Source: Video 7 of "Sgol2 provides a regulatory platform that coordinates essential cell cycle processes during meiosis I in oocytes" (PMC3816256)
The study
The authors use Sgol2 knockout (sgol2Δ/Δ) mouse oocytes, injected with mRNAs for normal, mutant or fusion proteins, to test what Sgol2 (shugoshin-like protein 2) does in the first meiotic division. One known binding partner of Sgol2 is MCAK, a kinesin that depolymerises microtubules.

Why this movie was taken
To test the effect of placing MCAK at centromeres artificially, by fusing it to CENPB-eGFP, in oocytes without Sgol2. Three live oocytes are shown, labelled in the frames: control with CENPB-eGFP (top left), SGOL2 knockout with CENPB-eGFP (top right), and SGOL2 knockout with CENPB-eGFP-MCAK (bottom centre). Green is CENPB-eGFP or CENPB-eGFP-MCAK (centromeres); red is H2B-mCherry (chromosomes). Oocytes were injected at the germinal vesicle stage, then released to mature. Images are z-projected confocal stacks; the methods give 8 to 16 sections, every 5 to 10 min for 12 to 14 h, for live imaging in general. No clock or scale bar is visible.

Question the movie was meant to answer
How do chromosome shape, the spacing of paired centromeres and chromosome movements compare between the three conditions over time?

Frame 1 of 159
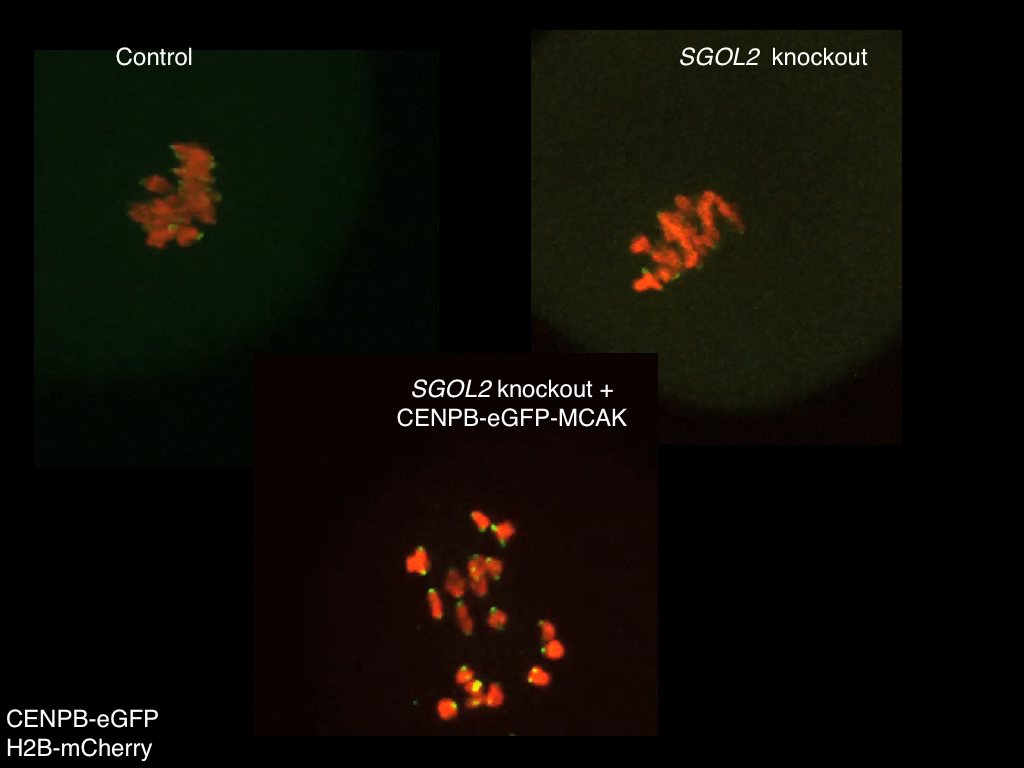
Each panel shows a mouse oocyte in meiosis I, in which homologous chromosomes are joined by crossovers and arm cohesion as bivalents. H2B-mCherry labels the chromatin, and CENPB-eGFP binds centromeric satellite DNA, marking the two centromere regions that spindle microtubules pull apart; the spindle itself is unlabelled. Normally, opposed pulling puts each bivalent under tension and aligns it, until separase cuts arm cohesin and the homologues part. Sgol2 protects centromeric cohesin through this division and, in other work, brings MCAK to centromeres, where it can depolymerise microtubules and probably moderate pulling. Tethering MCAK through CENPB asks whether it can replace that one function without Sgol2.

All three oocytes already have condensed chromosomes, so they have probably passed germinal vesicle breakdown. The control bivalents are gathered into a compact but uneven group with centromeres mostly at its edges. Those in the knockout form a looser, elongated group, some looking drawn out, perhaps from greater pulling. With CENPB-eGFP-MCAK, short, compact bivalents lie scattered, several with centromere foci at opposite ends; tethered MCAK may be weakening attachments, or this oocyte may simply be at an earlier stage. A single projected frame cannot decide, and the panels may not be matched in time.

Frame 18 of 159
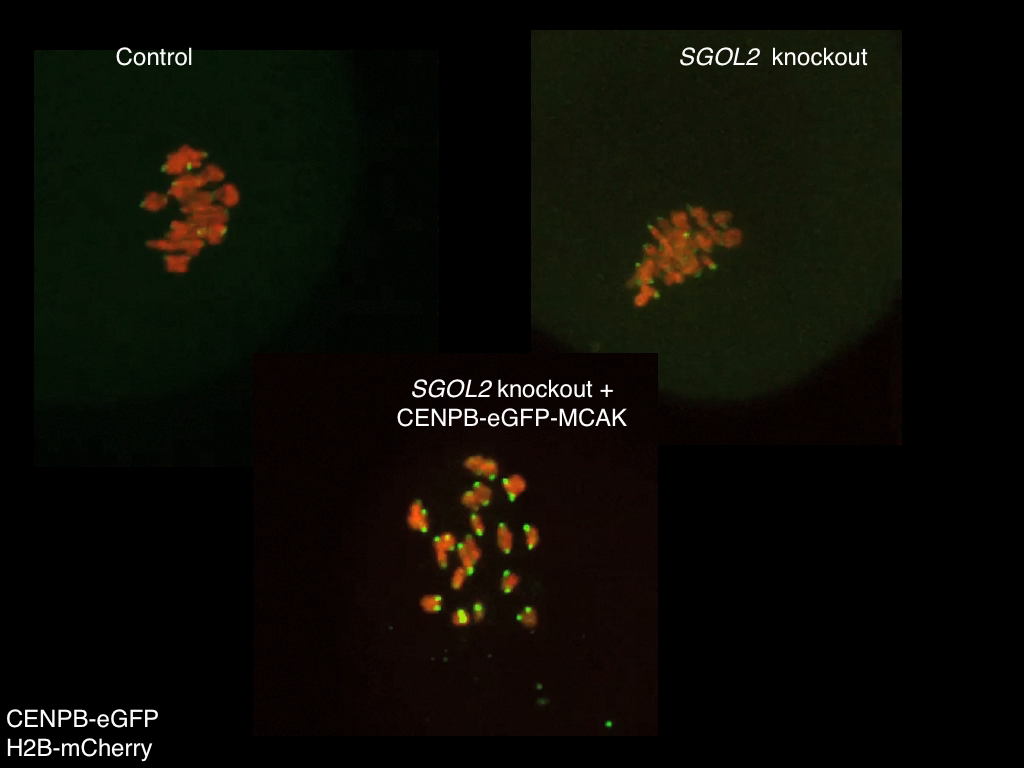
The control and plain knockout bivalents stay gathered as a group, probably held by spindle forces acting on both homologues, while those carrying CENPB-eGFP-MCAK still form no plate. In the control, more bivalents resolve as short, roughly parallel rods across the group. The knockout group keeps about the same outline but opens slightly, showing parallel rods across its middle while a few bivalents trail at one end. Loss of Sgol2 has not stopped most bivalents congressing, and no homologues have visibly separated.

With tethered MCAK, the bivalents keep changing neighbours and the lower outliers move nearer the rest, yet the set remains dispersed. Some are stretched between centromeres at opposite ends; others are rounded, with both foci on one side, as expected if bipolar tension is missing. MCAK may be destabilising kinetochore microtubules, but bivalents lying around a young prometaphase spindle would look much the same, so a simple delay remains possible. Centromere foci are stronger, perhaps as more fusion protein binds; the few specks away from chromatin may be fusion protein aggregates.

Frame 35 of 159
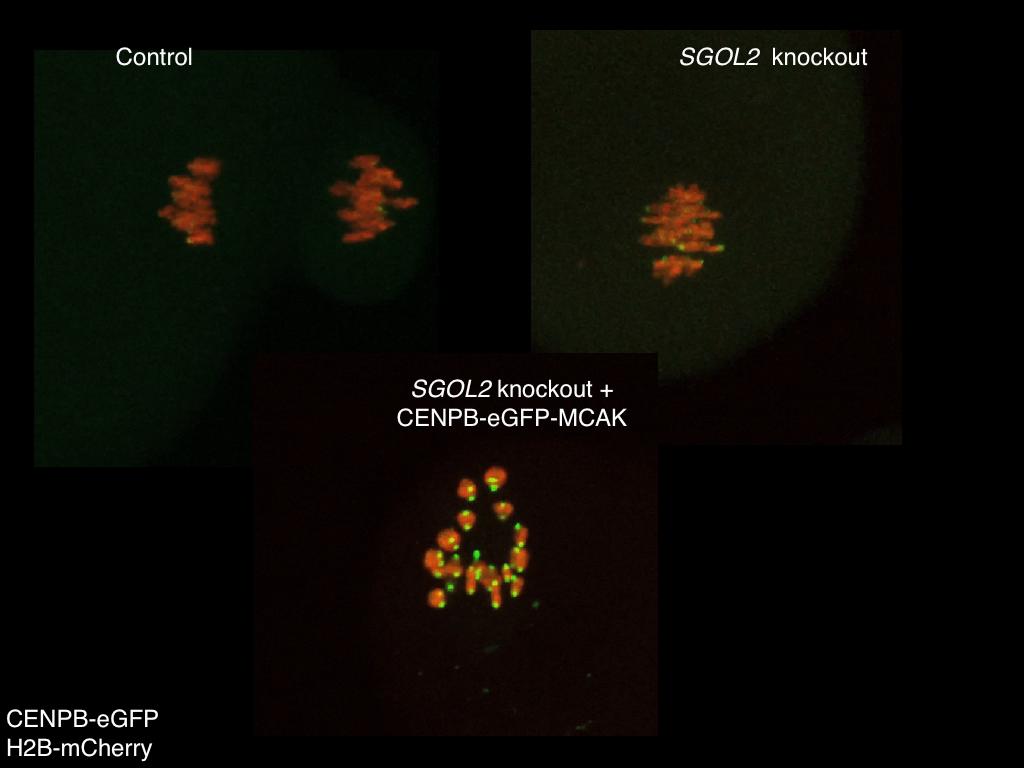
The control oocyte has gone through anaphase I. Its bivalents stayed together for most of the interval, then the homologues parted abruptly into two compact sets, one inside a bulging cortex that is becoming the first polar body. Known biology puts APC/C activation and separase cleavage of arm cohesin behind this step.

The plain knockout has not divided. Its bivalents have turned into an aligned stack of long, parallel rods with centromere foci mainly at their outer ends. The homologues are still joined and strongly stretched, consistent with high bipolar tension when Sgol2 is absent; the delay relative to control means little unless the panels are matched in time.

Bivalents with tethered MCAK remain unaligned and now surround a chromatin-poor centre. A faint haze of fusion protein fills the area they occupy, and a thin curved edge lies beyond the lower rods; MCAK in the same study's other oocytes coats the spindle and its poles, so a spindle with at least one pole is probably present. The lower bivalents include short rods with foci at both ends, pointing toward that edge, whereas several upper ones have become round with both foci facing inward. These may be attached to one pole, or may sit on the spindle surface as in the normal prometaphase belt (PMC12457643). MCAK thus seems to reduce stretching, and biorientation is at best incomplete.

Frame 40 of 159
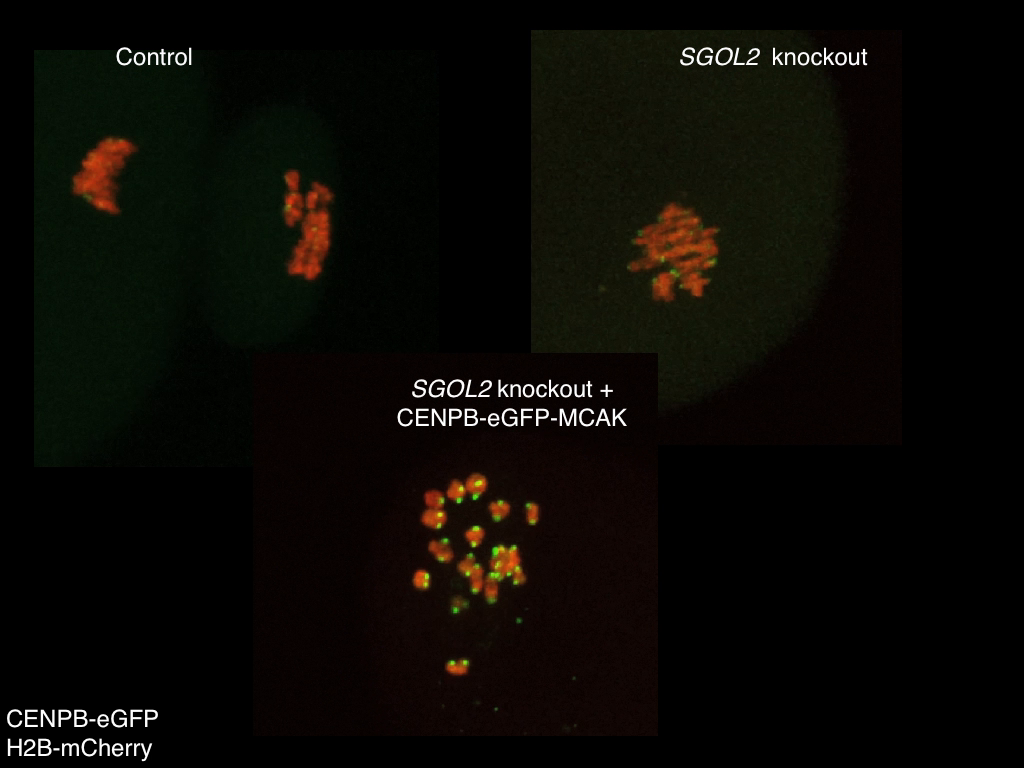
The control oocyte is completing meiosis I. Its polar body has become a distinct oval with a dark boundary against the oocyte. The chromosomes left in the oocyte pack into a curved mass, as in late anaphase or telophase, while the polar body set flattens into a bar with a few chromosomes slightly apart.

The plain knockout keeps its stack of long bivalents, with foci mostly still at their outer ends. At one edge, chromatin that formed a single band now appears as two side-by-side pieces. Homologues may be starting to part there, but turning bivalents could look the same, and there is no general anaphase.

With tethered MCAK, the open ring breaks up as bivalents move into its centre or cluster to one side. One bivalent appears far from the rest, beyond the faint curved edge of fusion protein that probably marks a spindle pole, with both foci facing back toward the group. Blurred chromatin had already shown near that edge, so it more likely came back into the imaged depth than travelled there now. Such a polar bivalent is probably attached to the near pole only, or not at all. Homologues remain paired and compact, consistent with incomplete biorientation rather than anaphase.

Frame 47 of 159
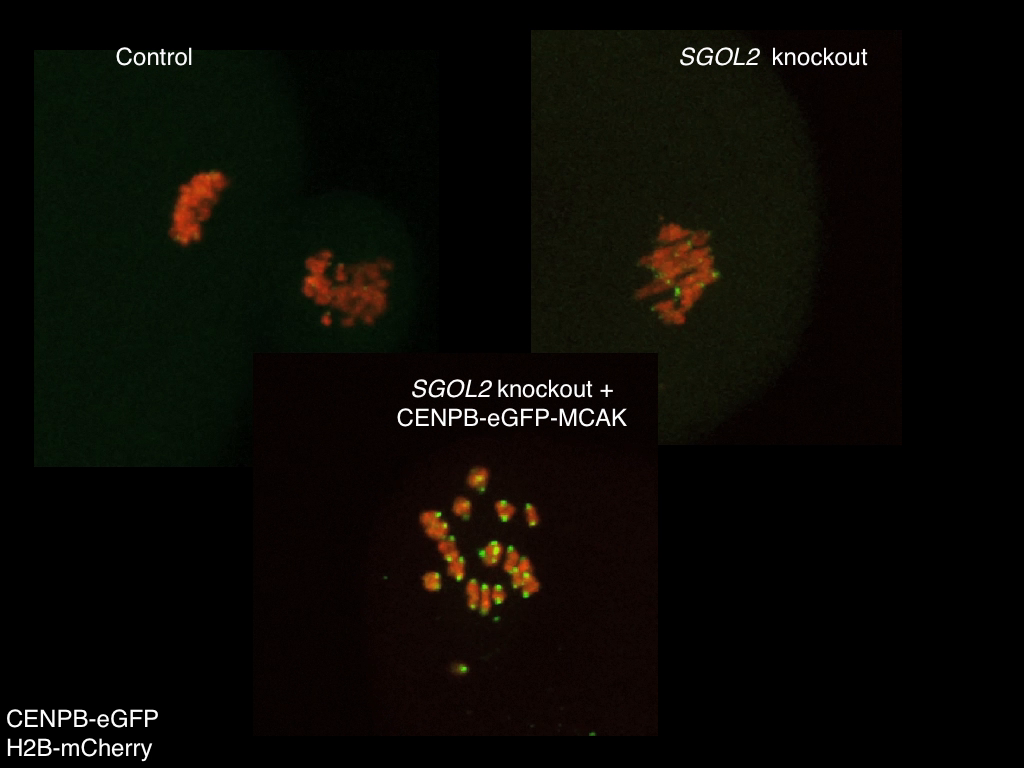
The control oocyte has finished separating its first polar body, which has rounded up. The chromosomes kept in the oocyte stay condensed in one compact bar, as expected because oocytes go into meiosis II without rebuilding a nucleus. Those in the polar body break from their bar into loose clumps, probably because no organised spindle holds them. Much of the sets' shift is movement of the whole cell.

The plain knockout still holds its stretched bivalents in a tilting stack. The two pieces that looked like parting homologues have not drawn apart and are no longer distinct, so turning bivalents now explains them better than early anaphase. Arm cohesion evidently still resists the pull.

With tethered MCAK, the central cluster loosens and a ring partly re-forms. Three short rods lie side by side along its lower edge with foci at both ends, suggesting local biorientation under weak tension, while others remain round. The distant bivalent does not rejoin them; its fading to a single focus probably means it has turned or left the imaged depth.

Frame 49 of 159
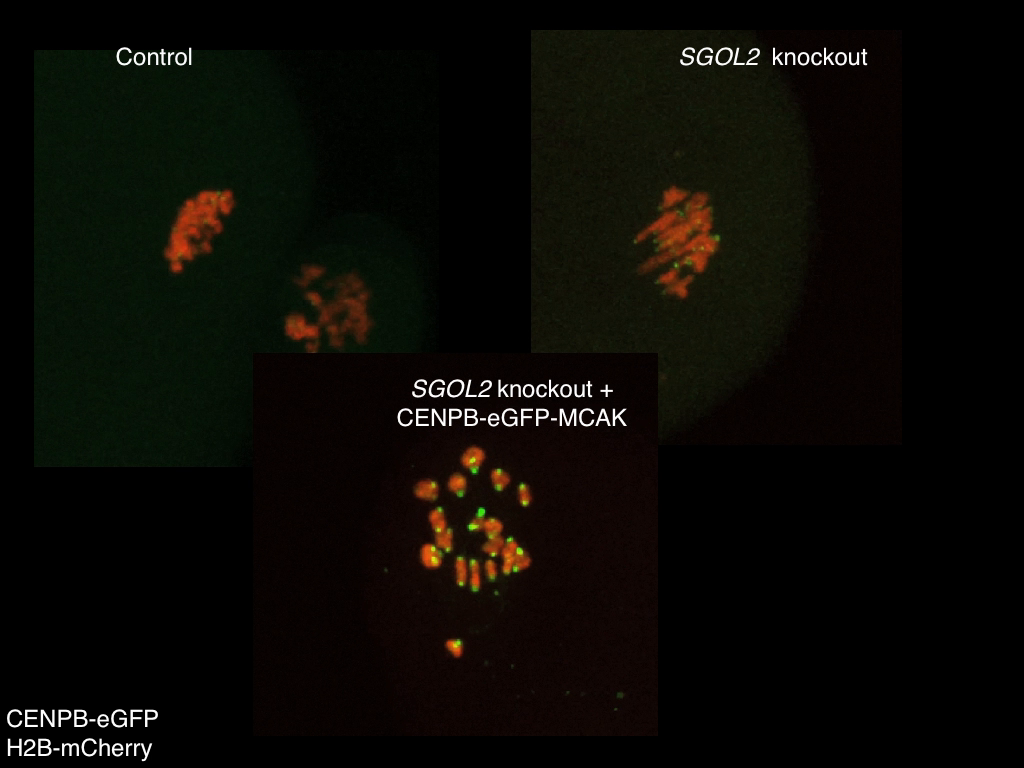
The bivalents carrying CENPB-eGFP-MCAK remain in a prometaphase-like state: they turn and shift locally but make no progress toward a plate. Three rods along the lower edge keep foci at both ends and now look a little longer and more nearly parallel, which strengthens the case for local biorientation; they point toward the faint curved edge of fusion protein that probably marks a spindle pole. The upper and left-hand round bivalents still have foci facing inward, either pulled from one side only or lying on the spindle surface with centromeres toward it. In the centre, overlapping bivalents come apart, and bright foci project beyond the chromatin, perhaps where microtubules pull centromeres ahead of it. The distant bivalent, beyond the presumed pole, again shows two foci facing the group, so its fading was a change of depth or orientation. It has not rejoined the group; both moved together, probably by cell drift.

The plain knockout keeps its long, stretched bivalents in a stack without anaphase. In the control, the oocyte's chromosomes spread slightly but stay together, perhaps as a meiosis II spindle assembles, while those in the polar body disperse further.

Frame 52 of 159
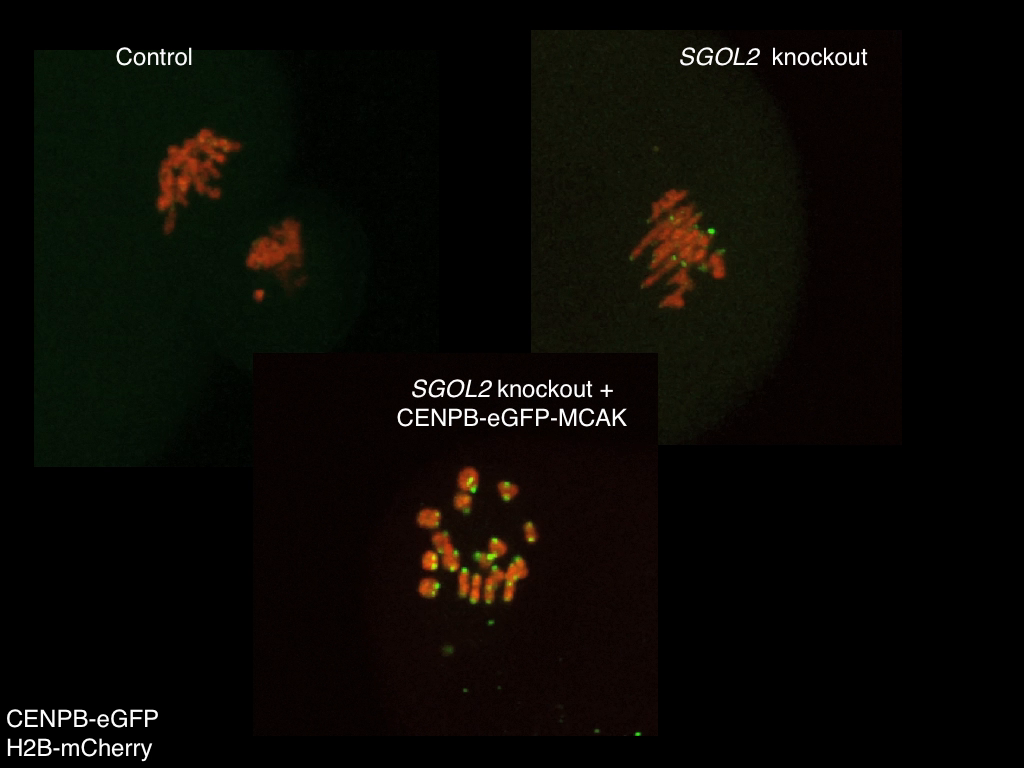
The bivalents carrying CENPB-eGFP-MCAK are biorienting locally without forming a full plate. The lower row grows from three clear rods to four, parallel and with centromere foci at both ends, so their homologues probably feel opposed pulling from a spindle that is still at least partly organised. They are much shorter than the plain knockout's bivalents, consistent with tethered MCAK weakening the pull. Round bivalents on the left keep both foci facing inward, and the upper ones also stay out of the row. The distant bivalent fades to a faint focus, probably by moving out of the imaged depth again.

The plain knockout's long bivalents splay slightly, and a short piece stands out at one side. It carries two centromere foci, both drawn out toward the stack, so it is a whole bivalent displaced from the plate rather than a parted homologue. General anaphase has not begun.

In the control, the retained chromosomes loosen into an arc with arms projecting toward the polar body, perhaps as a meiosis II spindle forms. The polar body's chromosomes bunch up again, except one, so their earlier dispersal was not lasting; rotation may contribute.

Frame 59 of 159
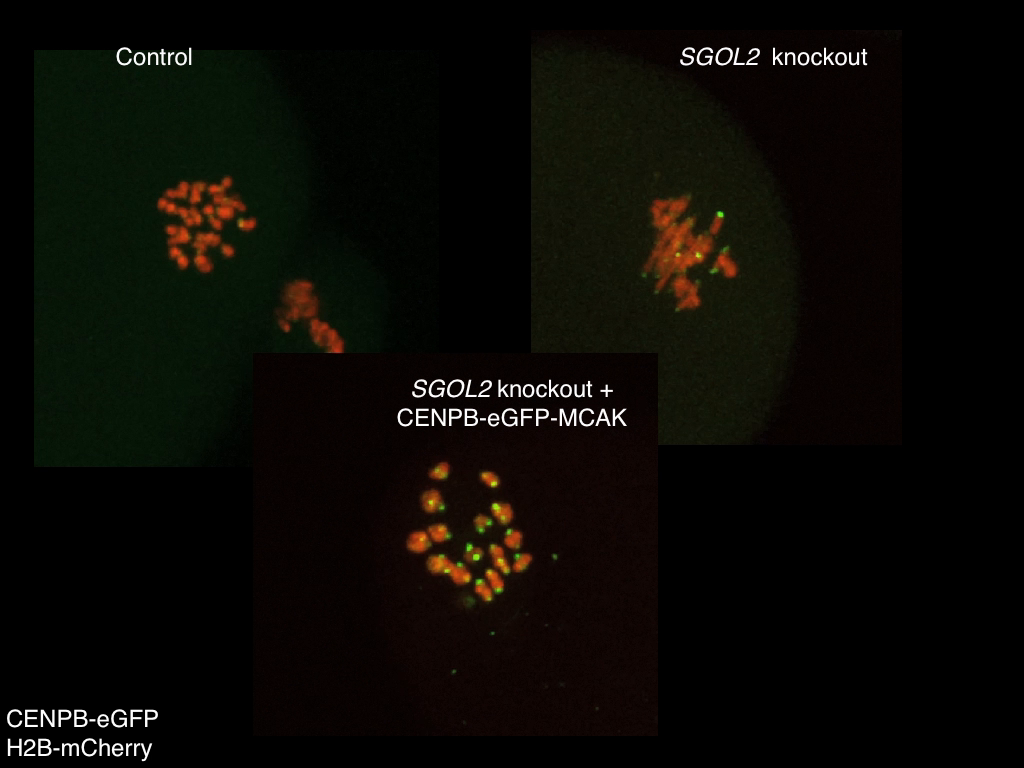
The control oocyte now looks like prometaphase II. Its retained chromosomes spread from the tangled arc into a rounded field of short, mostly separate bodies, probably dyads being captured by a meiosis II spindle. More bodies are visible than the 20 dyads expected, so many are probably the splayed arms or chromatids of dyads. Sister chromatids should still be joined by centromeric cohesin that Sgol2 protected, though pairs cannot be assigned here. A second chromosome clump appears abruptly in the polar body, more likely by turning into view than by new movement.

The bivalents with tethered MCAK lose the local order they had gained. The row of four breaks up, leaving about two parallel rods, while others turn so that foci overlie their chromatin. The earlier biorientation was therefore transient, as expected if MCAK keeps destabilising attachments, although rotation of the whole group could hide some of it. They remain paired and compact.

The plain knockout keeps its stretched stack. The displaced bivalent at its side persists, its two centromeres pulled out as thin tips beyond the chromatin and facing the stack, and a rod with a bright focus projects nearby. It may be attached to both poles from an off-centre position, or not yet congressed. General anaphase has not begun.

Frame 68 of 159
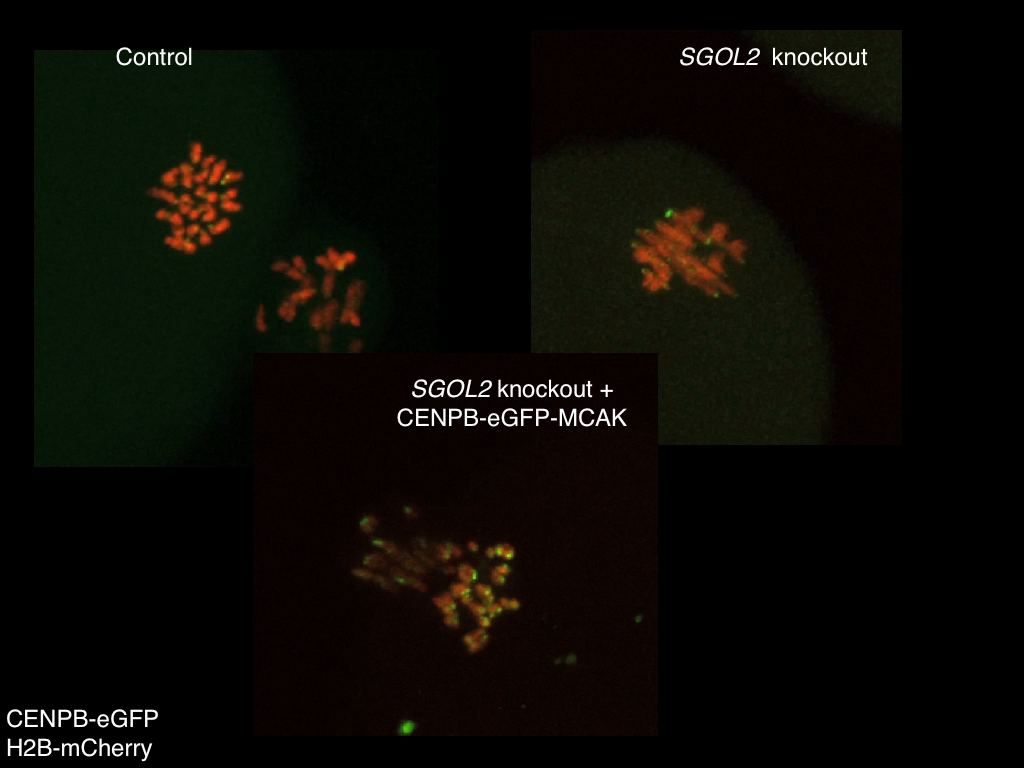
The oocyte with CENPB-eGFP-MCAK abruptly enters anaphase I. Its compact bivalents first stay paired in an open ring, then quickly break up into many smaller bodies, which separate into two unequal-looking groups. One group is drawn out into streaks, as expected of chromosome arms trailing behind pulled centromeres; the other is clumped, and a couple of bodies lie apart. The streaked group is fainter, probably because it is moving out of the imaged depth. Separase has probably cut arm cohesin although no plate had been visible, so MCAK disturbed alignment without blocking division; a ring seen obliquely around the spindle could hide some equatorial order. Without Sgol2, sister centromeres may also come apart, but these images cannot resolve that.

The plain knockout's long bivalents remain joined and look longer as their stack turns. The displaced bivalent comes back against the stack, consistent with late congression, though turning could bring it there too.

In the control, the dyads settle into a rounder, more even array, perhaps a metaphase II plate seen end-on. The polar body's chromosomes scatter individually, consistent with a lack of spindle order.

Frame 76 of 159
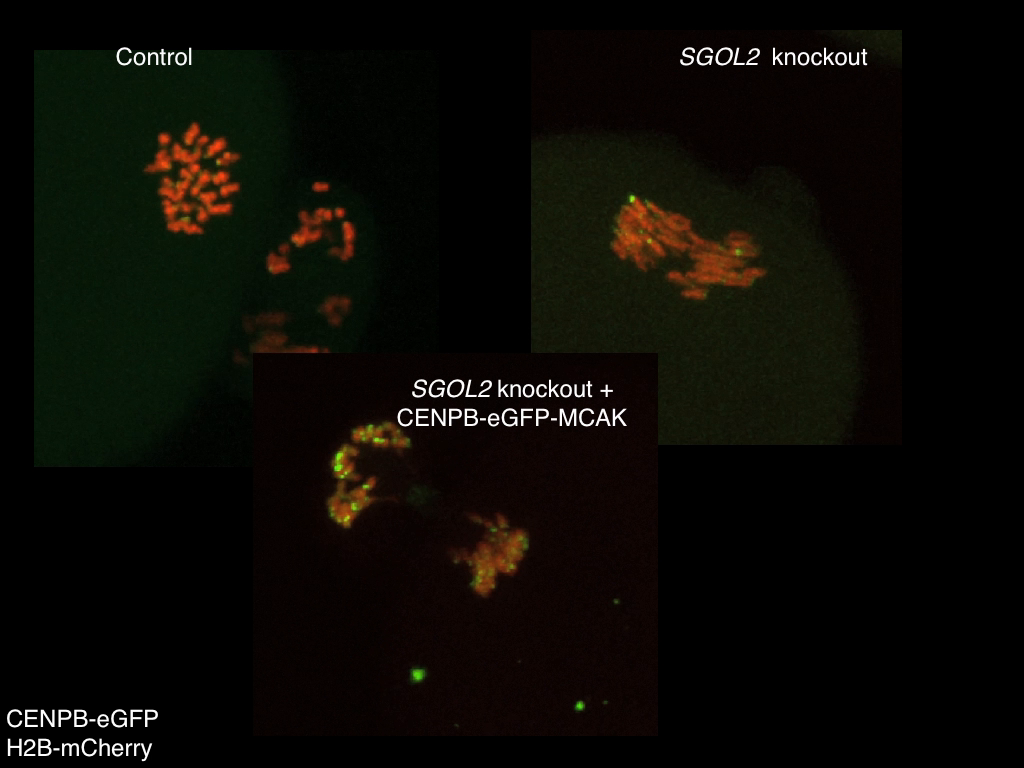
The plain knockout oocyte has now entered anaphase I, and abruptly. Its long bivalents stay joined in a parallel stack for most of the interval, then split into two sets of elongated chromosomes, probably as separase cuts arm cohesin. The sets still nearly touch, and the cortex bulges beside one of them, probably the start of polar body extrusion. Loss of Sgol2 has therefore not prevented homologue separation.

The oocyte with tethered MCAK carries its anaphase through and begins to form a polar body. Its two sets move well apart, at first with centromere foci leading and arms trailing in the more distant set, so the centromeres still follow microtubules despite MCAK. That set curls into an arc inside a small rounded lobe, parted from the oocyte by a dark cleft, while the set in the oocyte compacts. A few thin arms lag toward a faint patch of fusion protein at the neck between them, where MCAK in the same study's other oocytes marks the spindle midzone and midbody. The fainter set has brightened, supporting a depth effect earlier.

The control's retained dyads stay arrayed, as expected before fertilisation. The polar body's chromosomes divide into two loose clusters, probably by drift rather than an ordered division.

